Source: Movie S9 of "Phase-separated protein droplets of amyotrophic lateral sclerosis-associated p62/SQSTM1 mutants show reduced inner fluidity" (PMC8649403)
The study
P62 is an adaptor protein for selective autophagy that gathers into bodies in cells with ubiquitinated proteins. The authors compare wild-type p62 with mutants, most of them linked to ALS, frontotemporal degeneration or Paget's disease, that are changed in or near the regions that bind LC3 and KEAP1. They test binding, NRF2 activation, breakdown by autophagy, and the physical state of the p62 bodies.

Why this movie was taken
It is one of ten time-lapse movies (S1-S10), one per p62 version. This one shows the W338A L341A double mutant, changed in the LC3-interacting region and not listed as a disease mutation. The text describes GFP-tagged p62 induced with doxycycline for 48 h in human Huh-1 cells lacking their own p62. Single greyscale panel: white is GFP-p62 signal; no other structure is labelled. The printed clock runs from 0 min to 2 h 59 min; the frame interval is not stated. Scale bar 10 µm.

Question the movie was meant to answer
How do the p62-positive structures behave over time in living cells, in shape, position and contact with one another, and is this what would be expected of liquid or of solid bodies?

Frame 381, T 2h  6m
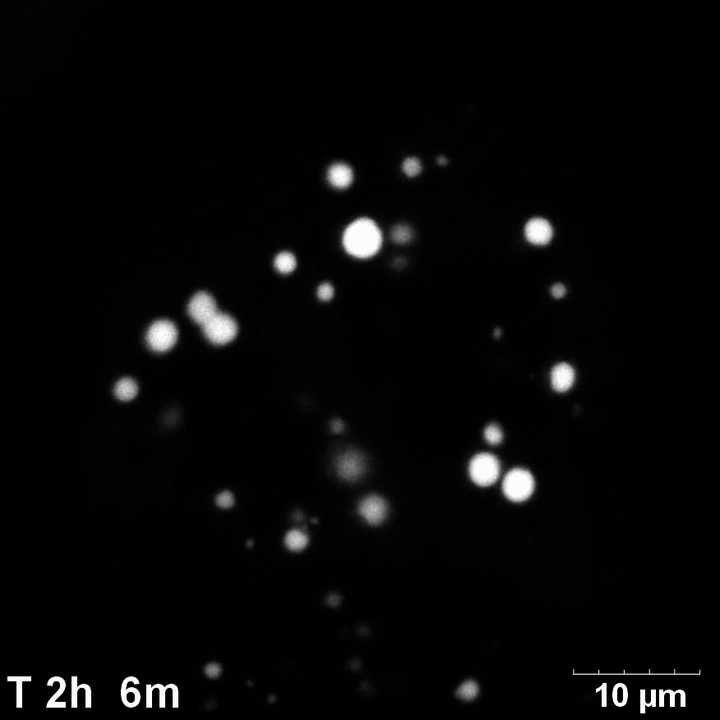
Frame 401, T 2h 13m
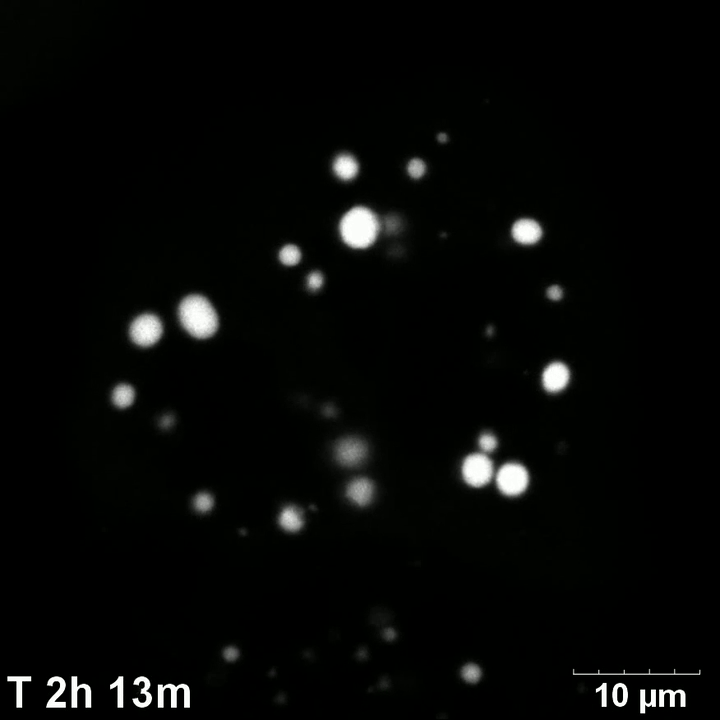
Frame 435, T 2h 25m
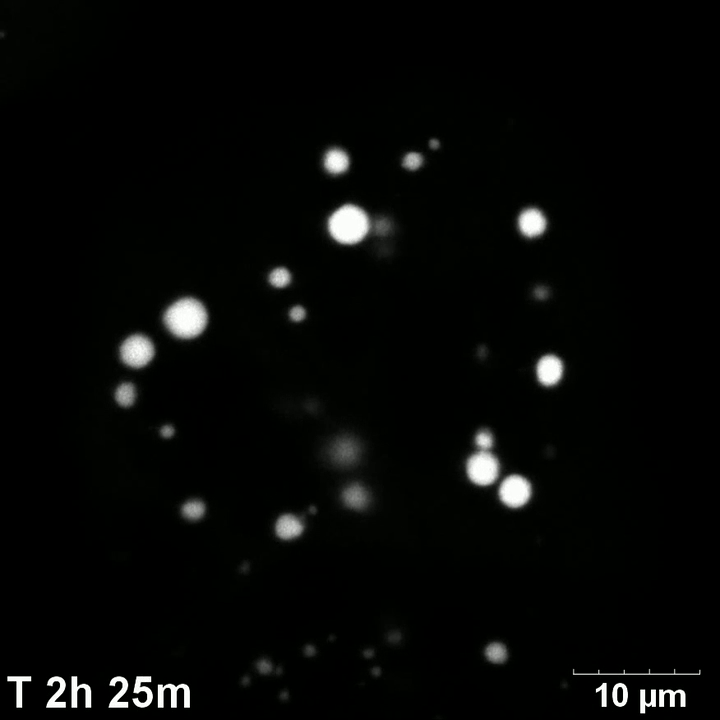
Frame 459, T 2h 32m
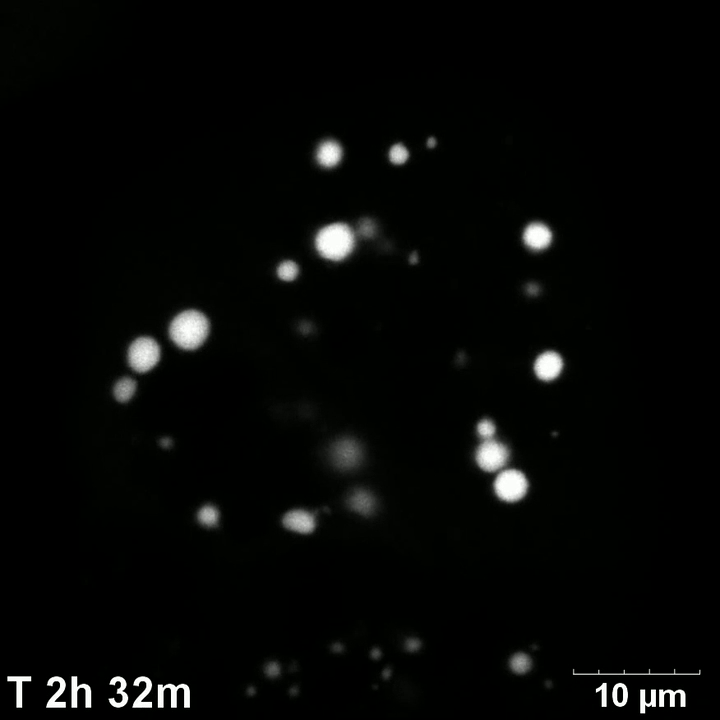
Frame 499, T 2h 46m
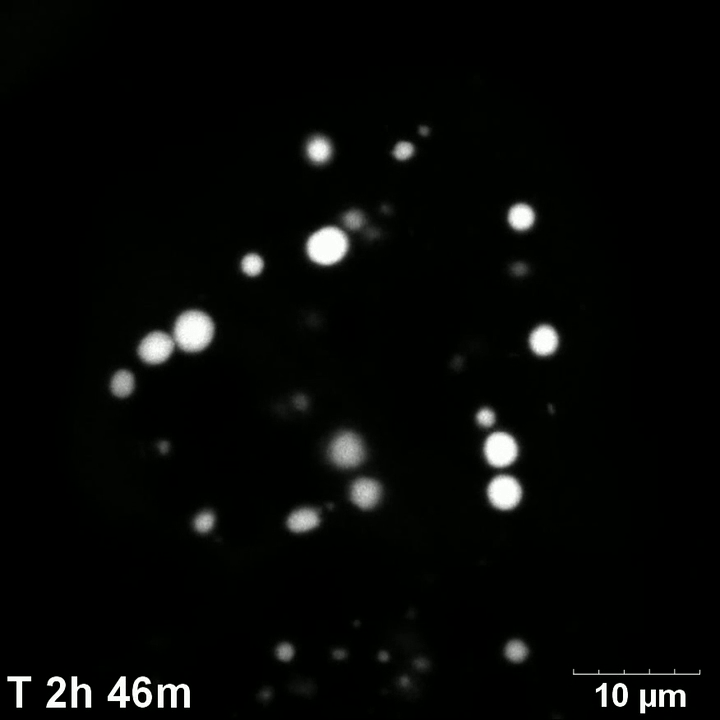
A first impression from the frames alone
Shape relaxation appears to break liquid size scaling within one cell: the larger merger rounds, the smaller one stays oval. Frames: the left-flank pair has a neck at 2h06, is a smooth oval at 2h12-2h13 and is nearly round by about 2h18-2h23. The smaller lower body merges with its blurred companion around 2h11-2h13 and still looks lumpy at 2h18. It is clearly oval at 2h32 and is oval or uneven at every later sampled time to 2h59. Established: if viscosity and surface tension are equal, a smaller droplet should round faster. Inference: bodies of this mutant may differ in material state within one cell (liquid versus gel or composite), or a local force holds the smaller one. A single label of 'liquid' would hide this. Its partial relaxation and re-stretching around 2h48-2h56 favours a force over pure arrest.

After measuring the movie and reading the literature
Small p62 drop turned oval late
In one cell, a small protein drop that seemed unable to round up after merging had in fact been nearly round for about 13 minutes and became oval only later, when three of four unmerged neighbours also became oval; the cause was not tested.

No force, label or z-stack test was possible, so the cause of the late oval is untested. Everything below concerns one cell.

The first reader saw a large merged p62 body become round while a smaller one stayed oval, and suggested different material states or a local force.

The large merger is real: two bodies fuse and round with a time constant of 3.6 min (3.9 in a second track).

The smaller body has a different history. A blurred cap disappears at about 2h12-2h14, probably a merger. The body then stays almost round, aspect ratio about 1.15, for some 13 minutes. Only after about 2h27 does it become oval (1.4-1.6); it drops to 1.22 near 2h49 and is stretched again by the end. A body that failed to relax would start elongated. This one (1 of 1) did not, so the failed-rounding reading is not supported.

What stretches it is less certain. Three of four unmerged left and lower neighbours also reach an aspect ratio of at least 1.2 late, against none of six right and top bodies in that period, although one of those had reached 1.24 earlier. Long axes align with the arc of bodies late (p = 0.007; p = 0.018 for the four unmerged ones) and not before; I chose the time split after seeing the shapes. This favours a local deformation, at about 50%.

Several measurements speak against a simple squeeze. The small body's minor axis and signal grow, which suggests added material, perhaps from the beads beside it. Minor axes shrink in only two of five bodies. The two unmerged left neighbours correlate weakly with each other (0.21). One of six bodies is not aligned, and the ring of bodies shrinks only after the elongation has begun.

Early in the same cell two small bodies merge to a radius of about 0.9 um and round with a time constant of 4.4 min. Small bodies can therefore relax. It is not faster than the large one, but two events cannot decide size scaling, and fits elsewhere scatter.

All three other time-lapse movies measured also contain non-round bodies at times, mergers included; arc alignment was not tested there.

The paper reports movement, fusion, circularity and FRAP (Figs 6, 7), not shape kinetics in the parts read. The nearest paper opened describes p62 bodies in Huh-1 cells as low-liquidity gels that fuse (PMC7782522). What is new is two rounding times and one late regional elongation: a modest case.

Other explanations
1. Further merging or material gain from beads at its upper right, about 25% as main cause. For: faint bridge, corner, rising signal and rising minor axis. Against: the bead is still there at the end; 3 of 4 unmerged neighbours also elongate.
2. Stiffer or gel-like small body, about 10%. For: lower mobile fraction of this mutant in FRAP (Fig. 7C), and no test of this body's fluidity. Against: AR rose from about 1.15 to 1.6 after the merger and reversed between.
3. Turning, overlap or focus, about 10%. For: z unknown; lower-mid body changes brightness strongly, and its growing long axis may be focus. Against: smooth single outline of the small body; unsaturated.
4. Denting or wetting by an unlabelled organelle, about 5% alone; cannot be separated from a local force.
Broken size scaling: undecided. tau 3.6 min at R 1.45 um versus 4.4 min at 0.91 um is 2 events, the smaller beside a touching body; it is formally opposite to smaller-is-faster. Fits in other movies scatter, most usable ones 1.6-9 min and many failing.

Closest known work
Nearest opened: PMC7782522 (keyword passages): GFP-p62 bodies in Huh-1 cells are spherical, low-liquidity gels that move and occasionally fuse; same bodies, no shape kinetics or regional deformation in the passages read.
PMC8649403 (source, opened in part): fusion and lower internal mobility; no shape over time.
PMC10191439 (opened, keyword passages): stress granules in live cells have nonspherical base shapes and widely varying tension; different condensate, and it warns against conclusions from few bodies.
Abstract only: PMC11574006 (nuclear condensates deform and coalesce in confined migration), PMC9424315 (cytoplasmic forces reorganise nuclear condensates), PMC5939046 (p62 droplets fuse and recover), PMC13270050 (p62 bodies from fluid to gel-like; keyword search in text gave no match).
What is left as new: AR time courses with rounding times of 3.6 and 4.4 min for two mergers, and one late regional elongation in one cell.

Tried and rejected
First batch segmentation printed nothing, redone. Splices: none seen. Saturation: small body unsaturated. Ring shrinkage as the trigger: rejected, it starts after the first elongation. Size scaling across movies: fits scatter and many fail on touching bodies. Early small merger: automatic fit failed, replaced by two-blob fit. S19 FRAP movie: one body, no within-cell test. My first version gave 70% to a squeeze, selected three round reference bodies, and said other-movie ovals later round; narrowed here.

